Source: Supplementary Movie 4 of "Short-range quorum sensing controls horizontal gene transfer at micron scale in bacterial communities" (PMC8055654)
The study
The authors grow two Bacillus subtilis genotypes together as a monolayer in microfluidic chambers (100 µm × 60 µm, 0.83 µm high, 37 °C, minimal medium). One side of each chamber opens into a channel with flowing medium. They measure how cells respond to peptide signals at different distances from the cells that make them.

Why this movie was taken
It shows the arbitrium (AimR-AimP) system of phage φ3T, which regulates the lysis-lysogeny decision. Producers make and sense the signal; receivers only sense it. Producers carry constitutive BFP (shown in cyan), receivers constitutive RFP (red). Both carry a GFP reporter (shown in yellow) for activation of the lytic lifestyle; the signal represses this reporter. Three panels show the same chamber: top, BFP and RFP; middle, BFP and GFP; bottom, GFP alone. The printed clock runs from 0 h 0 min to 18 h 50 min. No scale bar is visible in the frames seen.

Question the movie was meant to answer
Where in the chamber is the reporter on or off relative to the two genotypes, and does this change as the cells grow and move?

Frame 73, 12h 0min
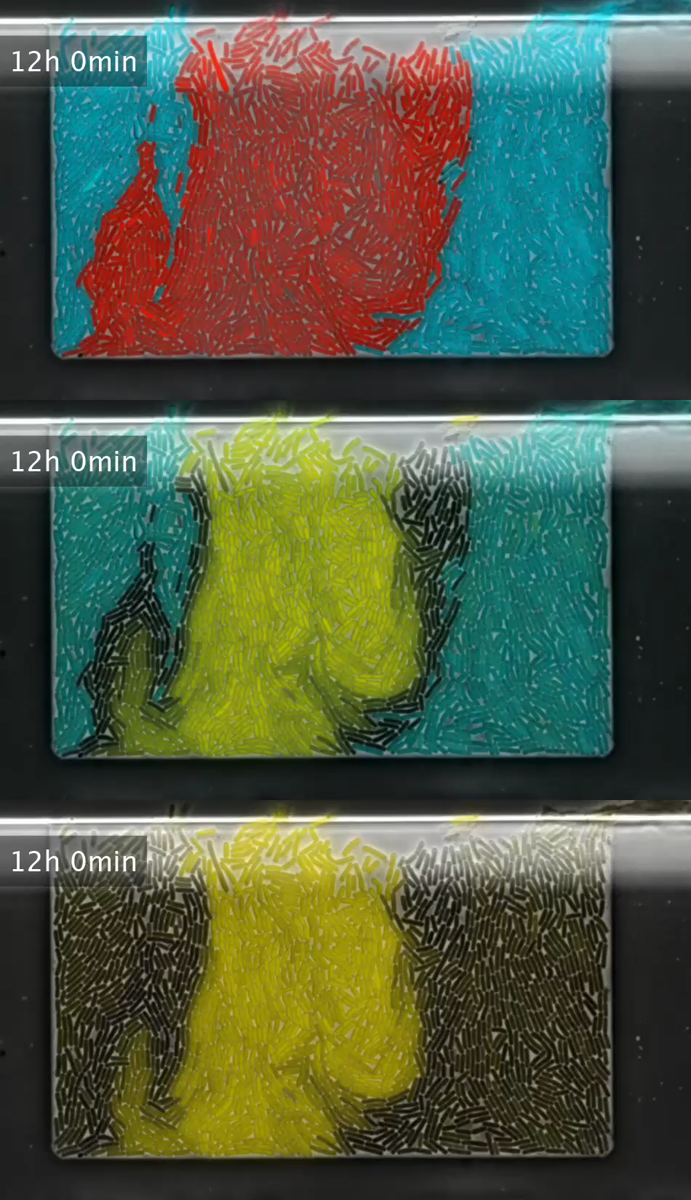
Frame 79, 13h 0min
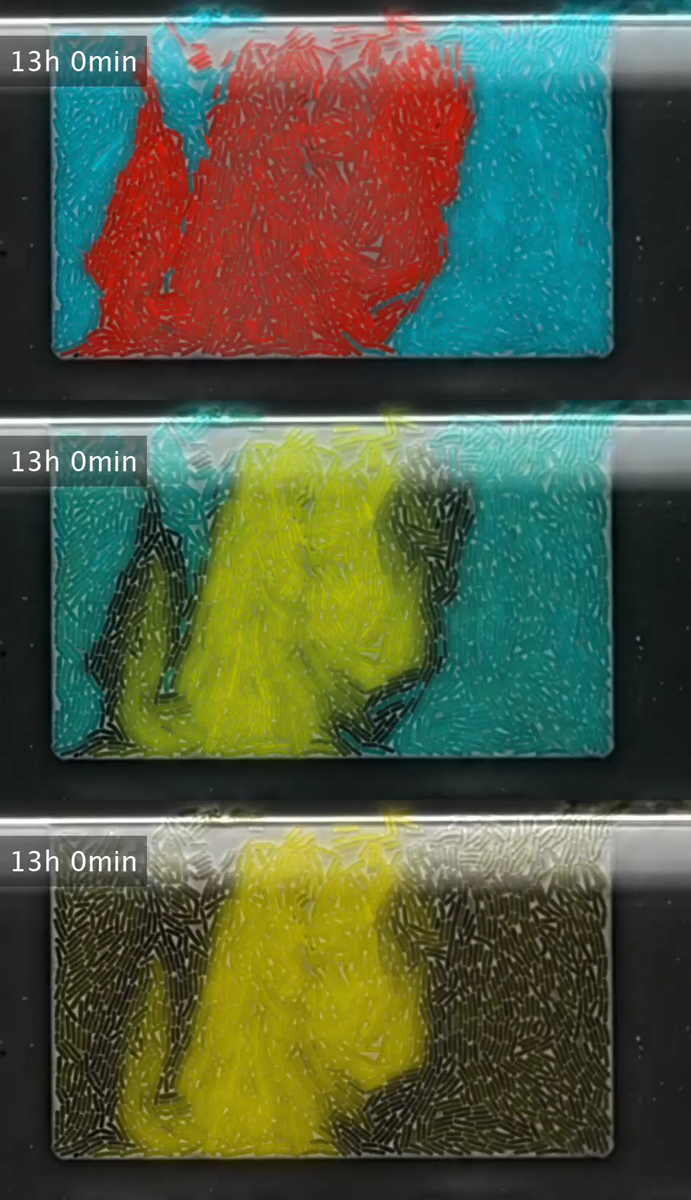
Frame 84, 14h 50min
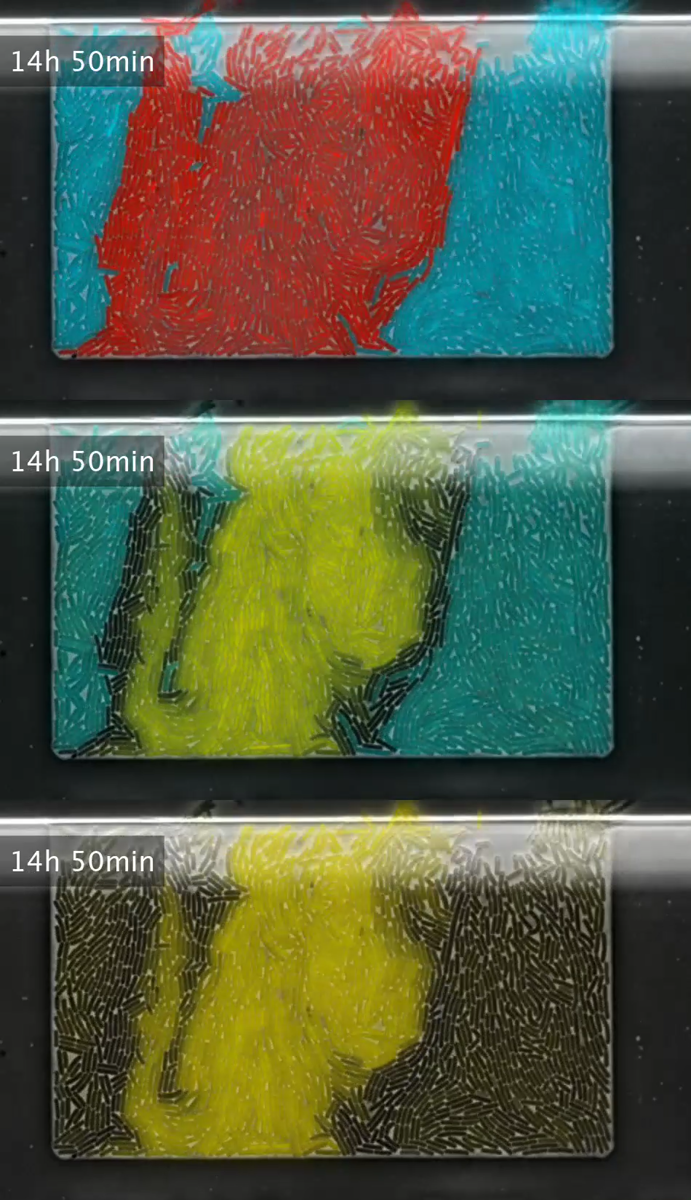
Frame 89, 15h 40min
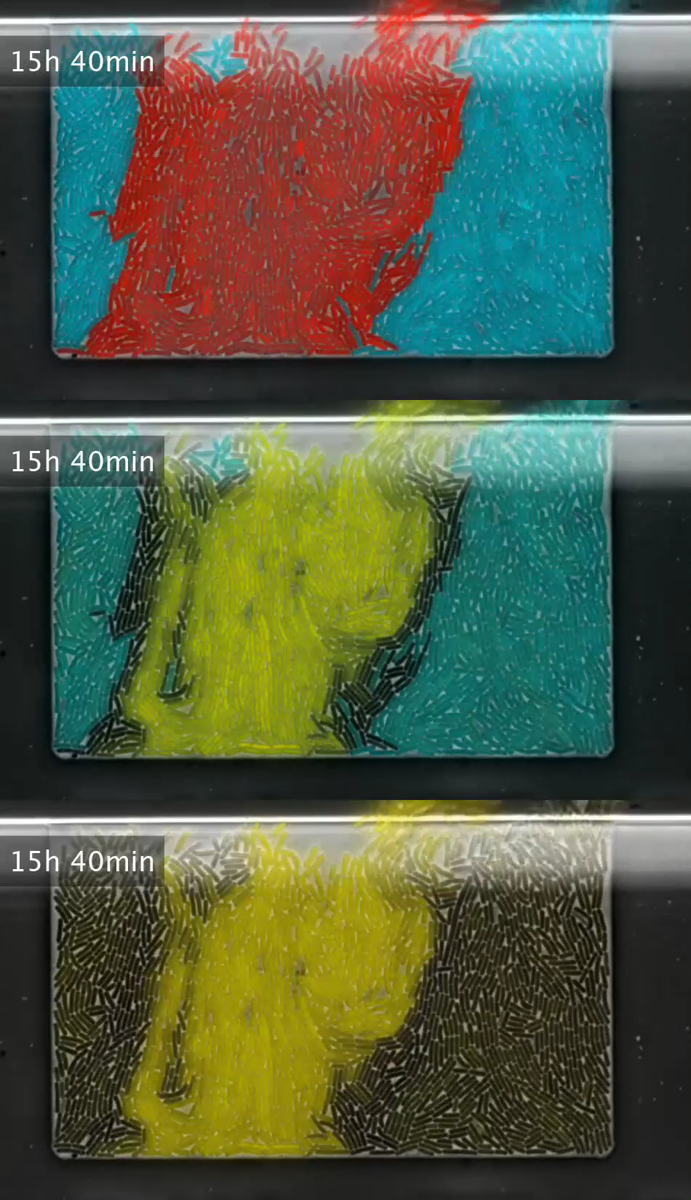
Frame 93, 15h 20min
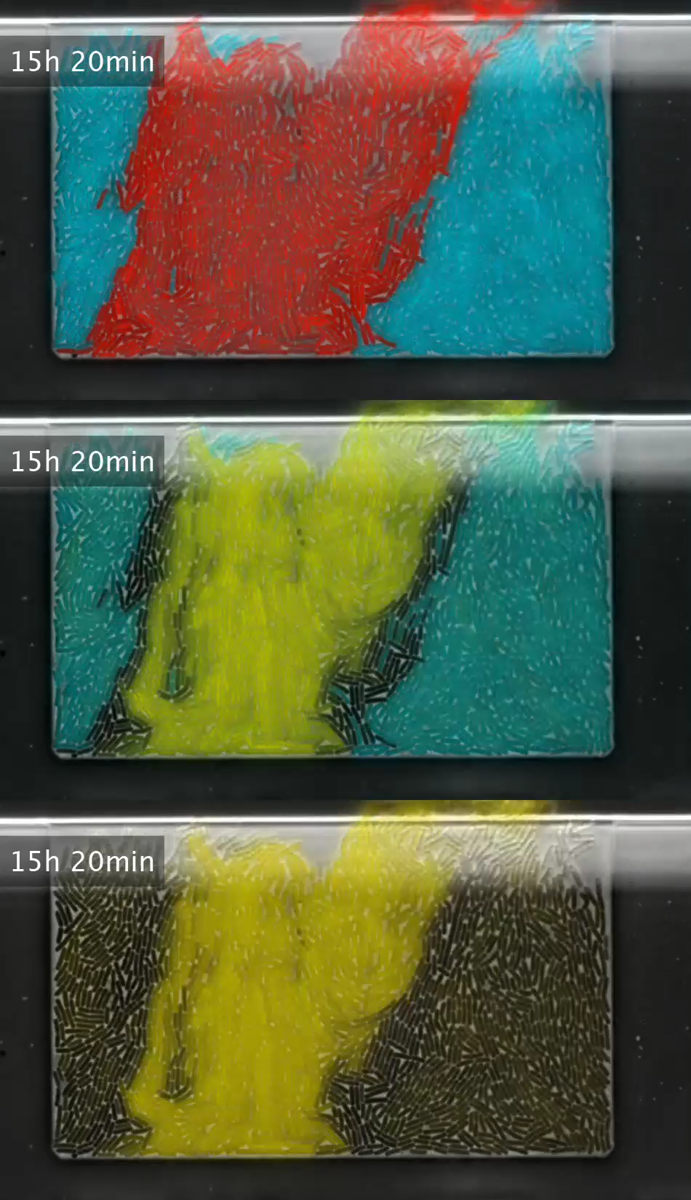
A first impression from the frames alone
A sharp step between bright and dim receivers that does not look like a smooth signal gradient. Seen: a broad zone of fairly uniform intermediate GFP lies inside the right pocket and meets the fully bright lobe along a sharp edge, well away from producers. Inference: a diffusing peptide should give a graded profile, so a plateau ending in a step looks like two streams of cells with different histories sliding past each other. GFP would then record where lineages have been as well as present AimP. The dim zone may be a cohort of once-repressed receivers rebuilding GFP together. Alternatives: a threshold response, or mixed bright and dark cells blurred into a dim average.

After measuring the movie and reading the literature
Dim receiver patch outlasts its producer neighbours
In one patch of one chamber, receiver bacteria that had been mixed with signal-making neighbours stayed dim for over an hour after those neighbours were gone, which suggests that their glow reports where they had been as well as the signal around them.

This rests on one patch in one chamber. Lineages and promoter activity were not measured, so the cause is inferred.

Receivers in this movie light up when they are far enough from AimP producers, usually going from dark to bright within about 3 to 8 µm. Near the mouth, around frames 76-86, one patch breaks the rule. Cells 8-10 µm from any visible producer read 39-61, while cells at the same distance on the same flank read 114-134, in 11 of 11 frames, with no producer found inside the pocket. The cells are individually dim. A very loose mask weakens the contrast but keeps its sign.

Two parts of the first reader's argument fail. The step is sharp only locally (1.4-2.8 µm at best; ordinary boundaries are 2.5-6.3 µm), and the shelf is not fixed: it goes from 23 at frame 72 to 57 at 82 and, after a dip, 107 at 90. Sharpness therefore says little. The distance mismatch, and a rise while distance hardly changes, say more.

The patch's past is visible. Producer strands were woven among these receivers in frames 44-66, and a last one lay inside until about 71; the pocket was then dark. It was also nearly stationary in frames 66-73, while the lobe beside it moved faster, and a dark object remained in it from 66 to 79. In Supplementary Fig. 20 even single-file producers darken receivers on both sides. So material that had been repressed lay beside material that had not. By frames 74-77, when the step was sharpest, both moved alike: live sliding is not supported, earlier shear is.

The simplest cause is stable GFP being rebuilt in slow-growing cells; no degradation tag is listed. Lingering peptide, invisible producers or slow protein synthesis could contribute. Some chambers in Supplementary Fig. 19 have inhibition zones above 9 µm, but this chamber's own flank does not.

The effect is not shown to be general. A left-hand patch that I first counted as a repeat has a producer strand beside it and is withdrawn. Movie 5, measured alike, shows no comparable patch.

The paper's Fig. 4 and Supplementary Figs. 19 and 20 plot or show steady distance patterns only, and its analysis uses the back of the chamber to avoid flow and washout. That stable reporters travel with growing cells and misplace activity is published (PMC3871705). What is left is a single filmed example with the opposite sign, mainly useful as a caution.

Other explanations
1. Threshold response to present AimP alone: 0.08. For: normal boundaries are steep; in Supplementary Fig. 19b a few of the 45 phage chambers have inhibition zones above 9 µm, up to about 12 µm, so dimness at 8-10 µm is not impossible. Against: in this chamber the flank is bright at that distance in the same frames (11 of 11), and the pocket brightens at near-constant distance.

2. Missed producers or lingering AimP as a main cause: 0.10 (as a minor contributor, higher). For: single-file producers repress receivers on both sides (Supplementary Fig. 20 image); my first mask did miss producers, both in the right pocket before frame 72 and on the left. Against: three masks find no producer in the pocket box, 11 of 11 frames. Cells out of focus or without BFP, and peptide itself, cannot be excluded.

3. Bright and dark cells averaged: 0.02. Against: individual cells are intermediate.

4. Display or focus artefact: 0.02. Frame 80 is blurred, but the step is sharpest in 76-78 and the shelf is mid-scale. Clipping of the bright lobe was not tested.

5. Mouth or jamming physiology (slower protein synthesis) as a main cause: 0.06. Against: the near-mouth zone was bright in frames 1-30. It may slow the recovery.

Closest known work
Nearest opened: PMC3871705 (passages read; theory of gene and protein expression in biofilms, 2013). Same: cells pushed by growth carry their proteins, and stable fluorescent reporters overestimate the active region. Differs: theory with P. aeruginosa colony data, mainly about oxygen; an induced reporter spreads too far. Left as new here: one filmed case of the reverse sign, in which released receivers remain too dim at a distance where neighbours are bright, in the arbitrium system.

PMC8055654 (source, opened): same movie, steady spatial reading.

Not opened, abstracts only: PMC4726700 (sender-receiver dynamics with lineages in microfluidic chemostats); PMC4510612 (synthetic sender-receiver system in B. subtilis biofilm). Neither opening mentions a spatial history effect. Other searches gave no closer match.

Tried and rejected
Left tongue as a second case: rejected. A more sensitive mask and the images show a thin producer strand there (producer pixels in the box 89-281 at frames 80-86), so its cells were not far from producers.
Window tracking near the mouth: correlations close to the null, so no backward lineage integration.
Landmark track after about frame 79-82: jumps, not used.
Growth-corrected promoter activity: slopes of 0.22-0.24 per min are clear, but growth estimates differ too much.
Sharpness as evidence against diffusion: rejected.
Movie 5 as a repeat: not found.

